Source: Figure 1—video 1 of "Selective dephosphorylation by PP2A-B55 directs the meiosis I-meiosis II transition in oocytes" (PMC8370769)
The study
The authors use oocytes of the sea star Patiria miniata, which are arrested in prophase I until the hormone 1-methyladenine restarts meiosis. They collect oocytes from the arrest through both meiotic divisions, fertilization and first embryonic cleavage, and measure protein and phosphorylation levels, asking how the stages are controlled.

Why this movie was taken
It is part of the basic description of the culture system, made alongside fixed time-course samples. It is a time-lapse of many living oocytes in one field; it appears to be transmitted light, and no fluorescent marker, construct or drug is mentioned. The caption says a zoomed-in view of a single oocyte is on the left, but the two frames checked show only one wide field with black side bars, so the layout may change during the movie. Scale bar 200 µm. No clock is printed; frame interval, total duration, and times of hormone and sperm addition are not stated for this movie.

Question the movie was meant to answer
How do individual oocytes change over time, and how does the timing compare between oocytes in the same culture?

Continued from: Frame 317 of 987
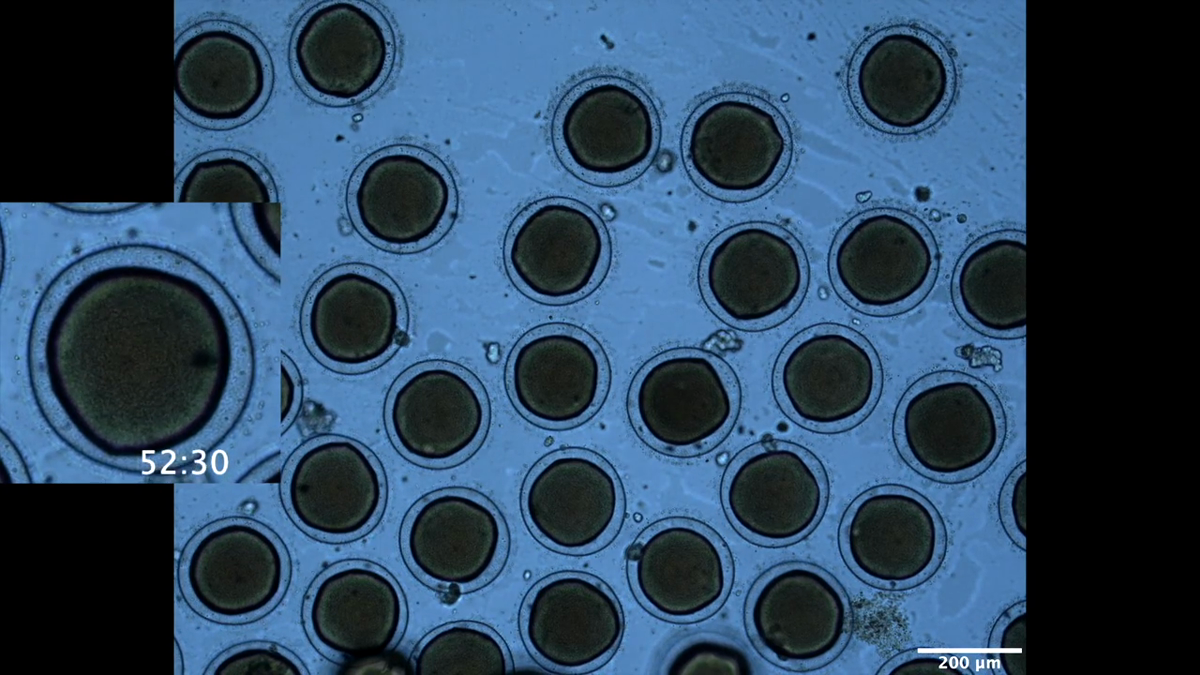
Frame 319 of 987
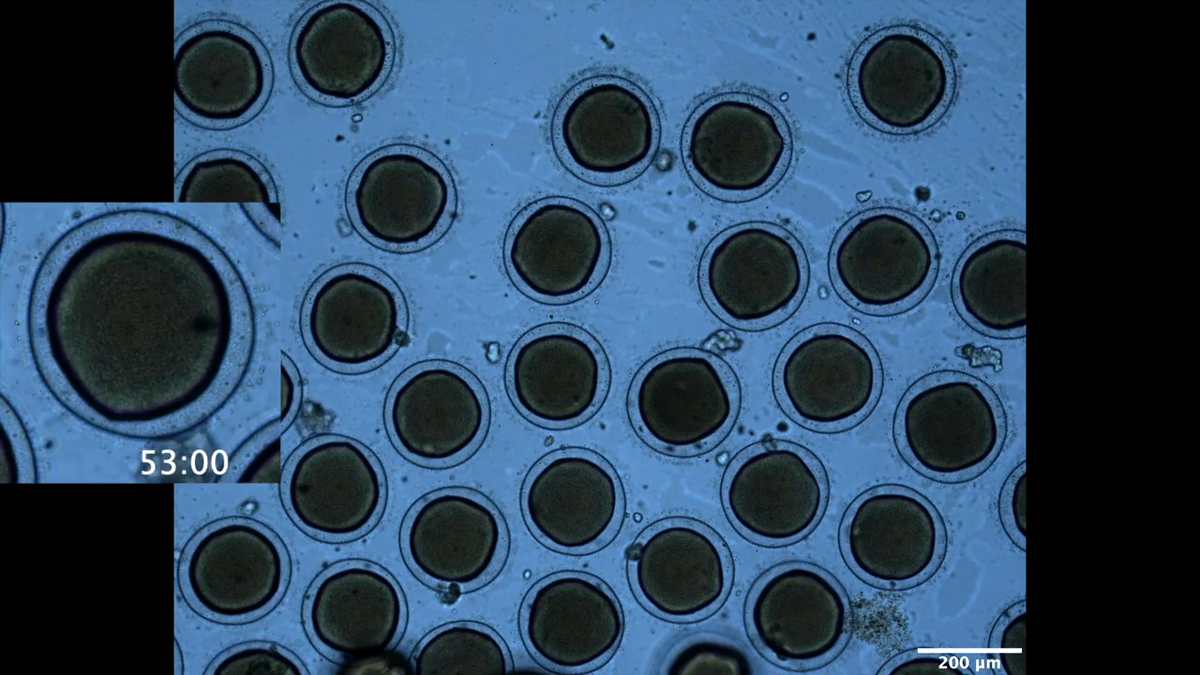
The zygotes do not visibly change over these thirty seconds and are probably still in meiosis I. The apparent shift of the magnified zygote is a recentred view: its neighbours in that view move with it, while the zygotes in the wide field hold their positions. Its outline, its gap of about 17 µm and the dark spot inside its margin all stay the same, so neither envelope swelling nor cortical movement is detectable here.

No bud or new body appears beneath any envelope, and the pointed egg keeps its tip. Half a minute is short beside meiotic spindle assembly and positioning, so this stillness does not argue for arrest. Chromosomes may be moving or aligning on a spindle that the yolk hides. The remaining corners did not relax further, so the rounding noted so far is slow, over minutes, rather than a rapid contraction.

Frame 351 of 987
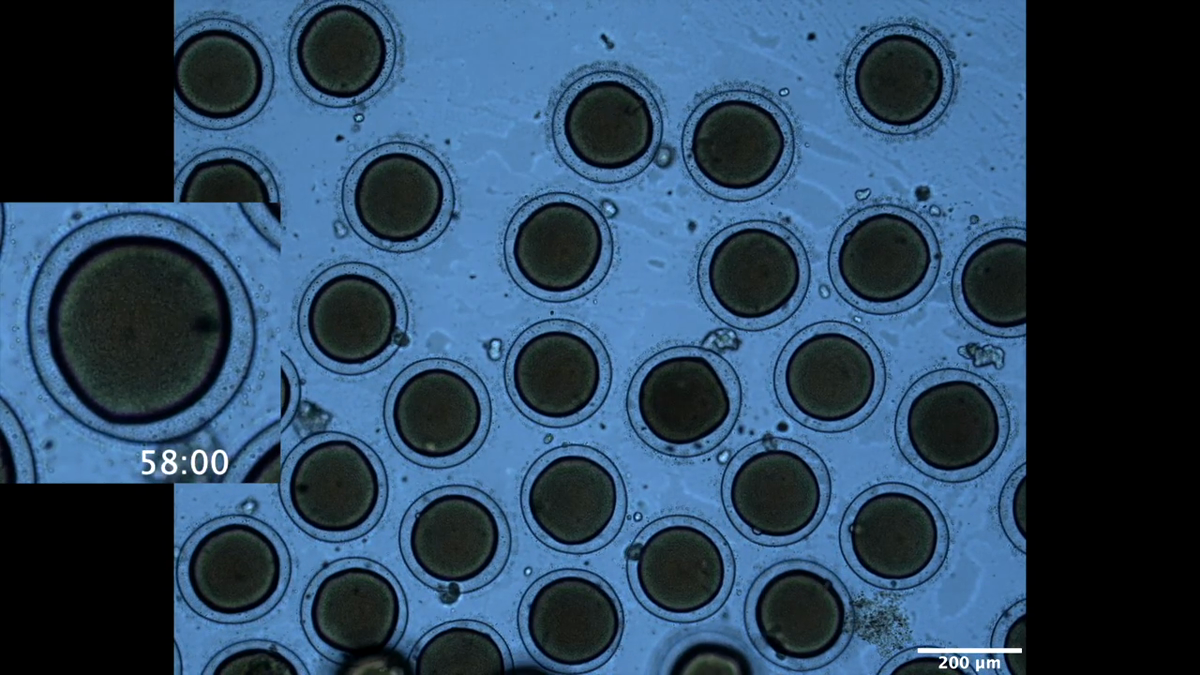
The zygotes are pulling themselves round, which suggests that cortical tension is rising as they near the end of meiosis I. Facets that had lasted many minutes smooth out across most of the field between 53:00 and 58:00, and a typical zygote is halfway round by about 57:00. The pointed egg still has its tip at 57:00, is blunt by 57:30 and keeps only a shallow corner at 58:00, so its projection was reversible, and it could have been a retracting cortical cone or a released tether. This rounding takes a minute or two, much faster than the slight easing before it.

In other work on sea star oocytes, falling Cdk1–cyclin B activity releases RhoA and drives a travelling band of actomyosin contraction that reaches the animal pole as the polar body forms (PMC5636809). The near-synchronous rounding fits that, although no travelling wave is resolved here and loosening attachments could contribute. Timing is not identical: some zygotes round earlier, while one unusually dark cell stays faceted.

Envelope gaps widen by only about 1 µm, so hydration is probably not driving the change. No polar body is certain yet.

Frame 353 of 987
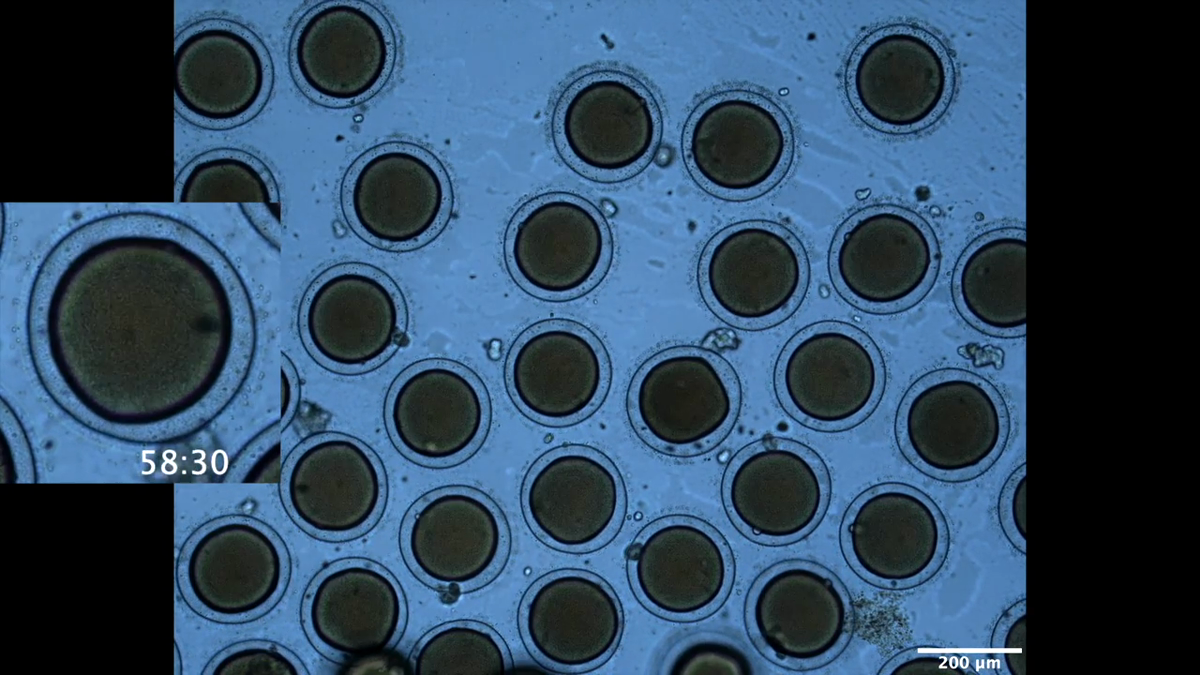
The last zygotes to round up are still pulling in their corners, so the cortical change spreads through the culture over minutes rather than striking every cell at once. Between 58:00 and 58:30, the magnified zygote blunts its last clear corner, and the formerly pointed zygote in the upper part of the field loses most of what remained of its point. A neighbour of the magnified zygote becomes only slightly smoother, and the unusually dark cell remains faceted.

That spread fits each zygote reaching anaphase I on its own schedule, with cortical tension probably rising as Cdk1–cyclin B activity falls. Tethers to the envelope letting go at different moments could look similar. The dark cell may be delayed or unhealthy.

Envelope gaps do not change, and no bud clearly pinches off. Small specks at some margins cannot be told from debris, so the first polar body is still unconfirmed.

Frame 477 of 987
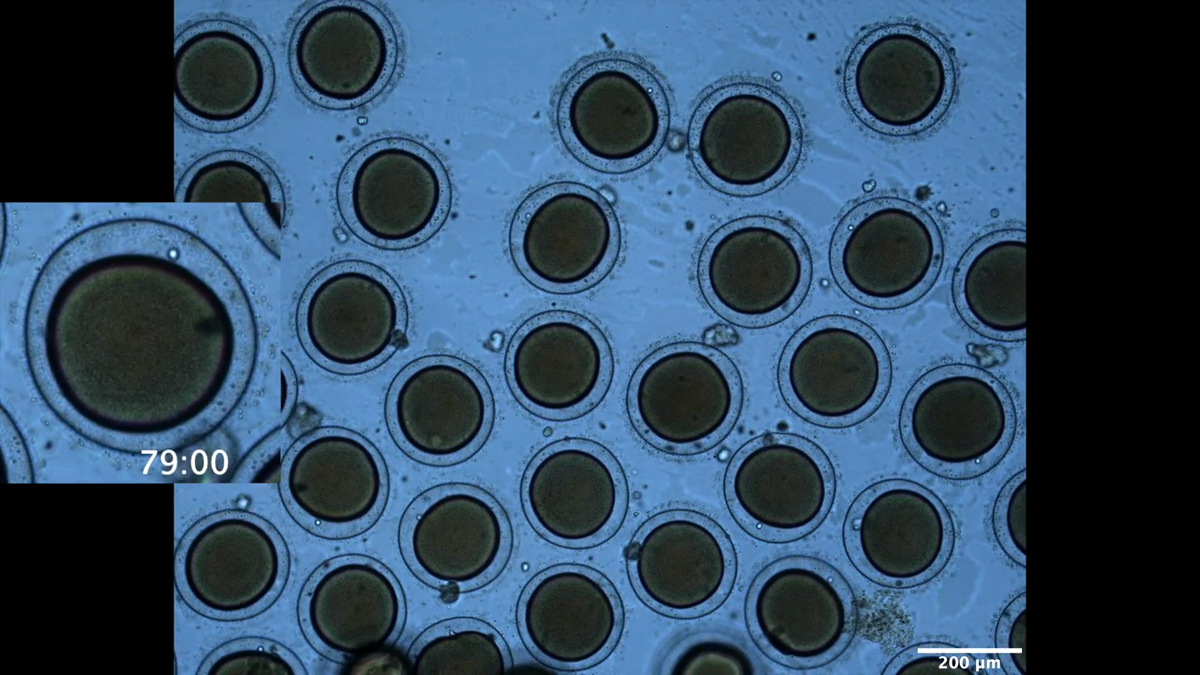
The zygotes complete meiosis I by budding off first polar bodies. The magnified zygote has no clear bud at 58:30, shows a low bulge at its surface by 59:00, and by 61:30 has a refractile bead about 10 µm across beneath the envelope, which stays there through 79:00. The authors' "Polar Body I" arrows mark many zygotes by 65:00. This bud following so soon after rounding supports the anaphase reading. The dark cell also rounds up by about 61:00, so it was late rather than obviously unhealthy.

A spindle held against the animal cortex probably lets a small contractile ring discard one chromosome set with little cytoplasm; in other sea star oocytes, pinching off needs Rho-activated actomyosin although protrusion does not (PMC5636809). After rounding, the magnified zygote flattens on its polar body side by 65:00, and about a third of the zygotes followed become clearly oval by 66:00–67:00. This suggests uneven cortical tension around division, and part of that shape remains at 79:00.

No second polar body is clear yet. In other sea star oocytes, partial cyclin B loss and Mos–MAPK activity lead directly into meiosis II without DNA replication, probably the hidden step now.

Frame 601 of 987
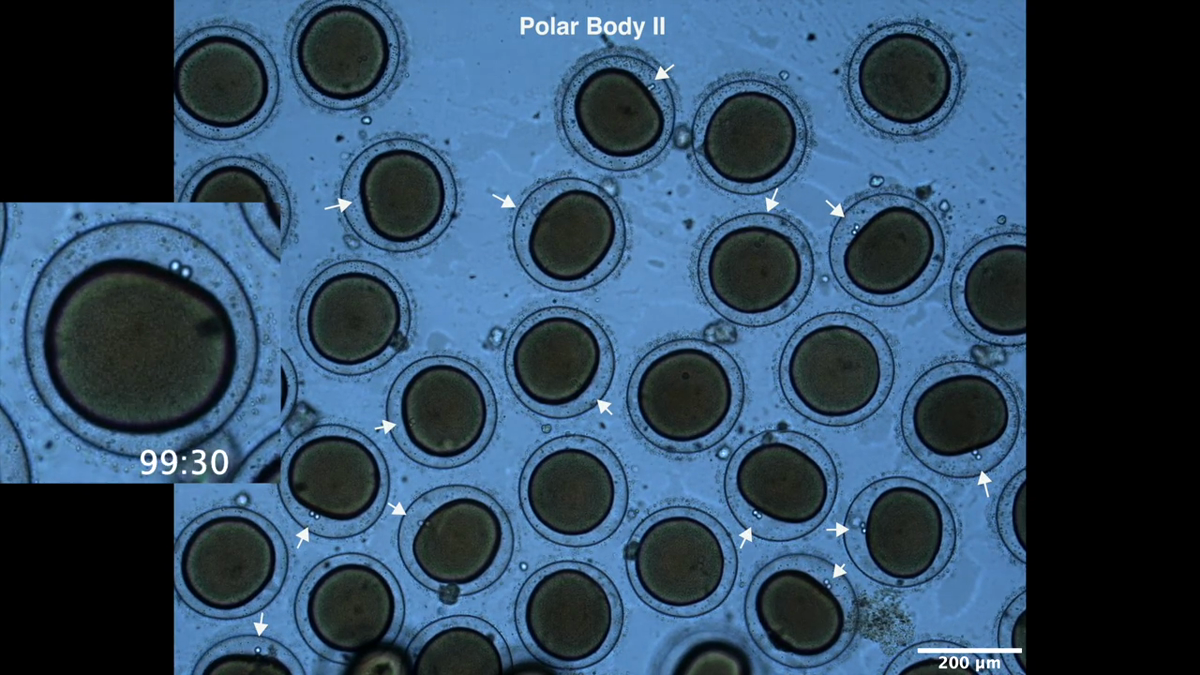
The zygotes complete meiosis II by budding off a second polar body beside the first. The magnified zygote has one bead through 89:00. By 93:00 a second sits against the cell surface next to it, roughly half an hour after the first appeared, and both remain at 99:30. The authors' "Polar Body II" arrows mark about half of the zygotes by 93:00, so this division too is fairly synchronous. Unmarked zygotes may carry theirs above or below the plane of view.

The neighbouring beads suggest that the second spindle assembled at the same animal cortex. Division of the first polar body could also give a pair, but the simultaneous shape change favours a new division: the magnified zygote is rounder at 89:00, then flattens on its polar body side by 99:30, as do several others. This repeats the meiosis I sequence, probably through anaphase cortical contraction. The maternal chromosomes left inside should now form a haploid pronucleus, hidden by yolk.

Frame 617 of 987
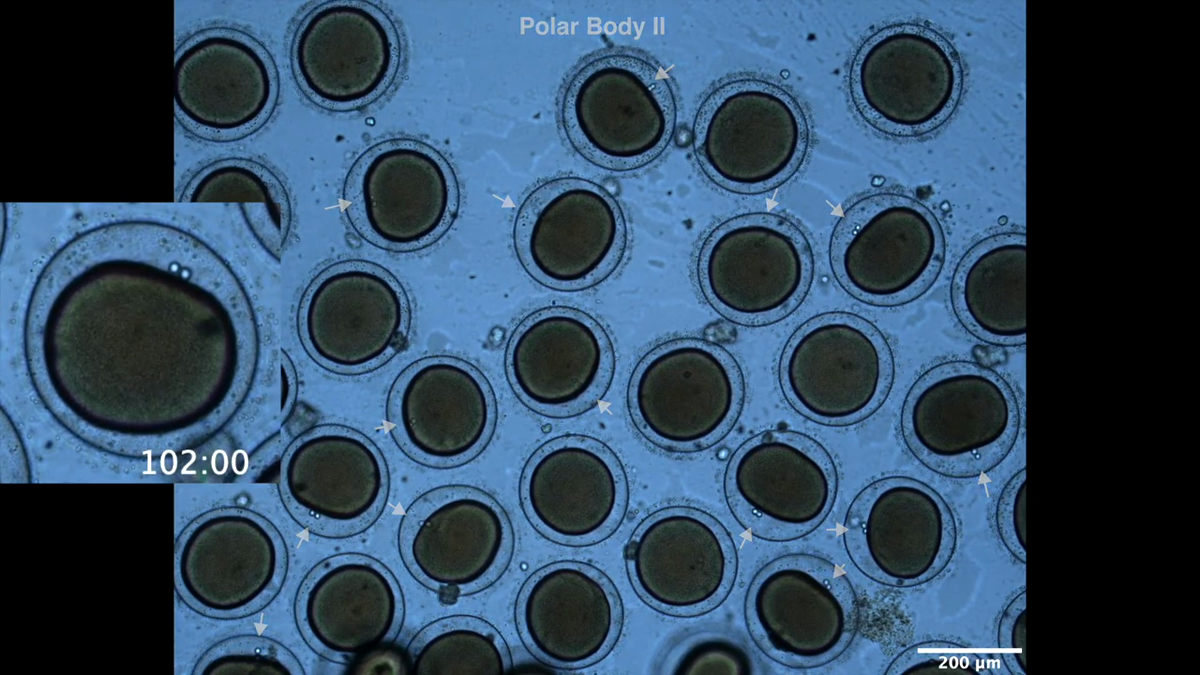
The zygotes are just past meiosis II and change slowly between 99:30 and 102:00. In the magnified zygote, both polar bodies stay side by side at the animal cortex and neither sinks back, which supports completed division rather than a temporary bulge. The flattening on that side is still deepening, and most of the zygotes that can be followed become slightly more elongated, while almost none becomes rounder. The animal cortex therefore seems to keep uneven tension for minutes after the bud forms; a shared trend like this is hard to explain by rolling, which would turn cells in different directions. No cleavage furrow is visible.

The important steps are probably internal. In other sea star zygotes, low Cdk1 activity after meiosis II lets the maternal chromosomes rebuild a nuclear envelope, while the sperm aster, whose centrosomes will organise the first mitotic spindle, helps bring the pronuclei together as DNA replicates. The yolky cytoplasm shows no clear pronucleus yet, so these frames cannot time that step.

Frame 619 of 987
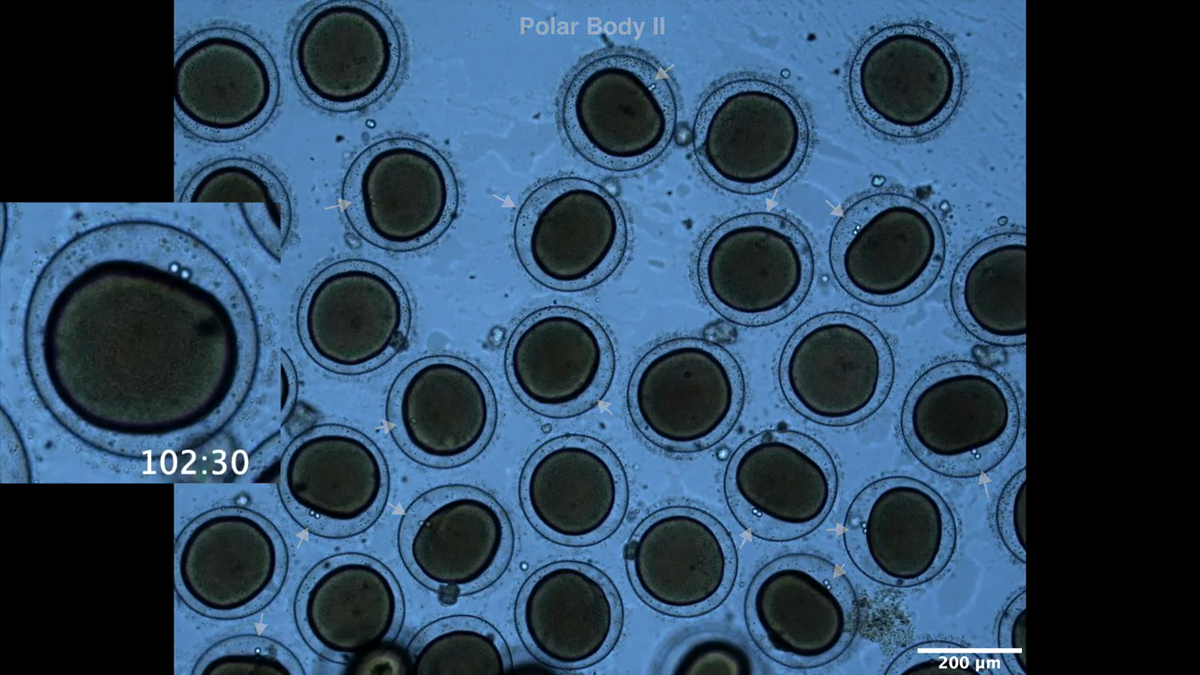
The zygotes do not visibly change between 102:00 and 102:30 and are probably in the interval between meiosis II and first mitosis. In the magnified zygote, the paired polar bodies and the dark spot near the margin keep their positions relative to each other and to the flattened animal side, so the cell is not detectably rolling inside its envelope. Half a minute is too short to show the slow flattening of the minutes before, and the zygotes that are oval remain oval. The field dims slightly as a whole, background included, so this is not a change in the cells.

No furrow begins in any zygote, and no clear pronucleus shows through the yolk. Half a minute is too short to indicate a pause. Pronuclear assembly, migration or DNA replication could be under way, with cyclin B probably building up again from maternal mRNA to drive the first mitosis, but none of this can be seen here.

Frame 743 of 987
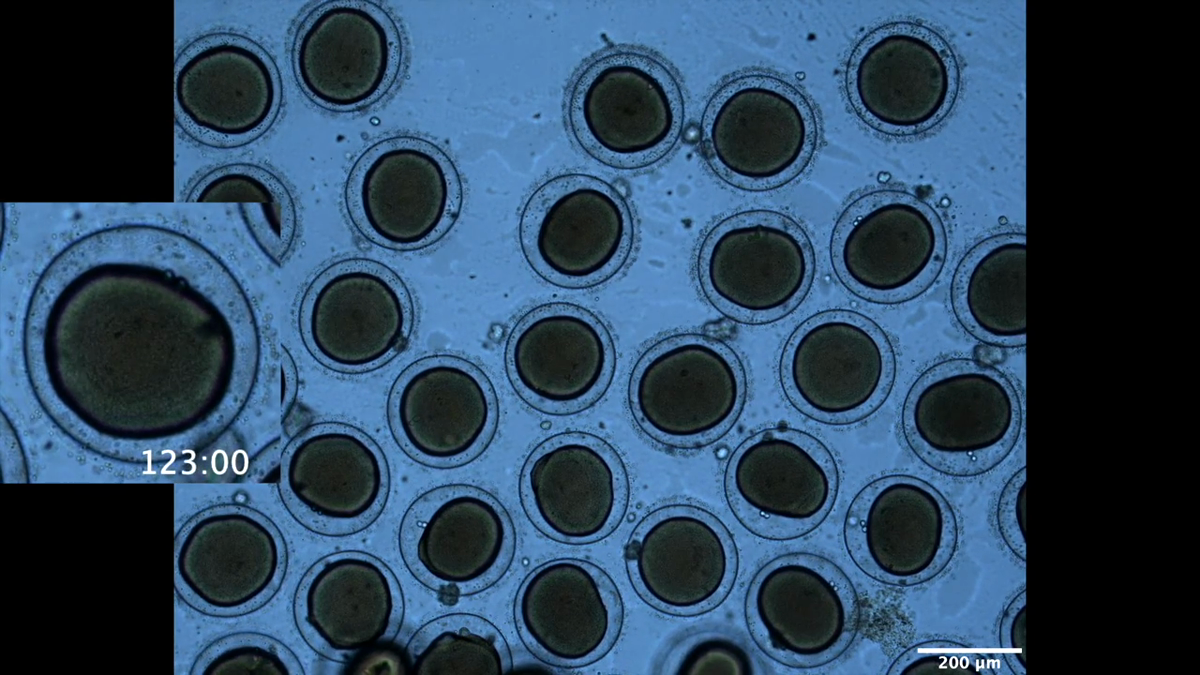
The zygotes deform together and then begin to recover, and remain uncleaved through 123:00, about 100 minutes after their envelopes began to rise. Most become more elongated for about another ten minutes after 102:00: a typical zygote's long axis goes from about 9% to 17% longer than its short axis, and 16 of 21 followed are most elongated between 108:00 and 115:00. By 123:00 most are rounder again. Zygotes without visible polar bodies, some nearly round at 102:00, join in within minutes and gain flat sides, shallow dents or a thin lobe at one edge. The deformation therefore follows a shared clock, about twenty minutes after the second polar body, too late to be only the bud's own contraction. A soft interphase cortex yielding to uneven tension is one possible cause; slow contraction is another. The dents and lobes do not progress to cleavage.

Pronuclear joining, DNA replication and cyclin B rebuilding are probably under way, but none shows through the yolk.

In the magnified zygote, the polar bodies stay at the animal cortex but darken from bright beads into bumps after about 116:00, probably by settling or leaving focus, since another zygote's pair stays bright.

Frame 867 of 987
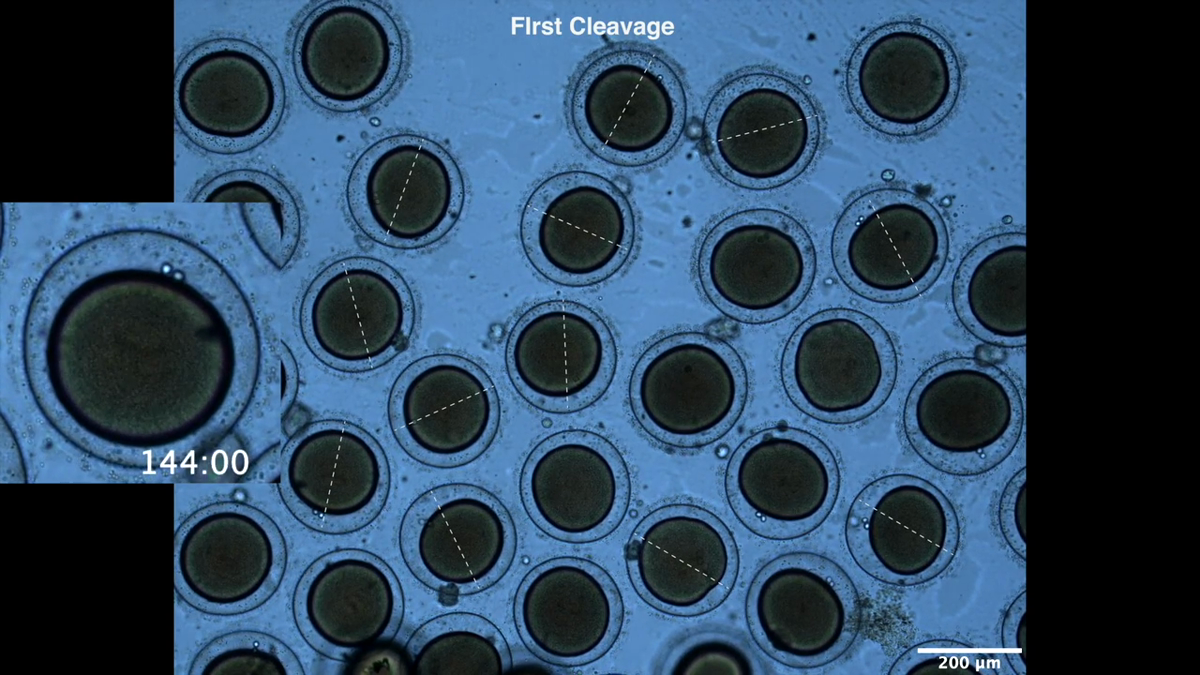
The zygotes are tightening into smooth, rounded shapes before first cleavage, probably as rising Cdk1–cyclin B drives mitosis and the cortex stiffens. Flat sides and shallow dents present at 123:00 mostly smooth out by 133:30–137:00, then change little. Their reversal across the culture supports a softer cortex between divisions and argues against early cleavage or injury. One unmarked zygote goes the other way, from round to slightly angular by 144:00, perhaps because it is on a different schedule.

The authors' "First Cleavage" lines, in place by 140:00, mark planes in about half the zygotes, but no furrow is yet clear. Where polar bodies are visible, several lines pass near them and cross the cell's shorter axis, as expected if a spindle along the longer axis places a furrow through the animal pole. The yolk hides that spindle.

The magnified zygote's polar bodies are bright beads again by 133:30, so their darkening was positional or optical, not lasting loss.

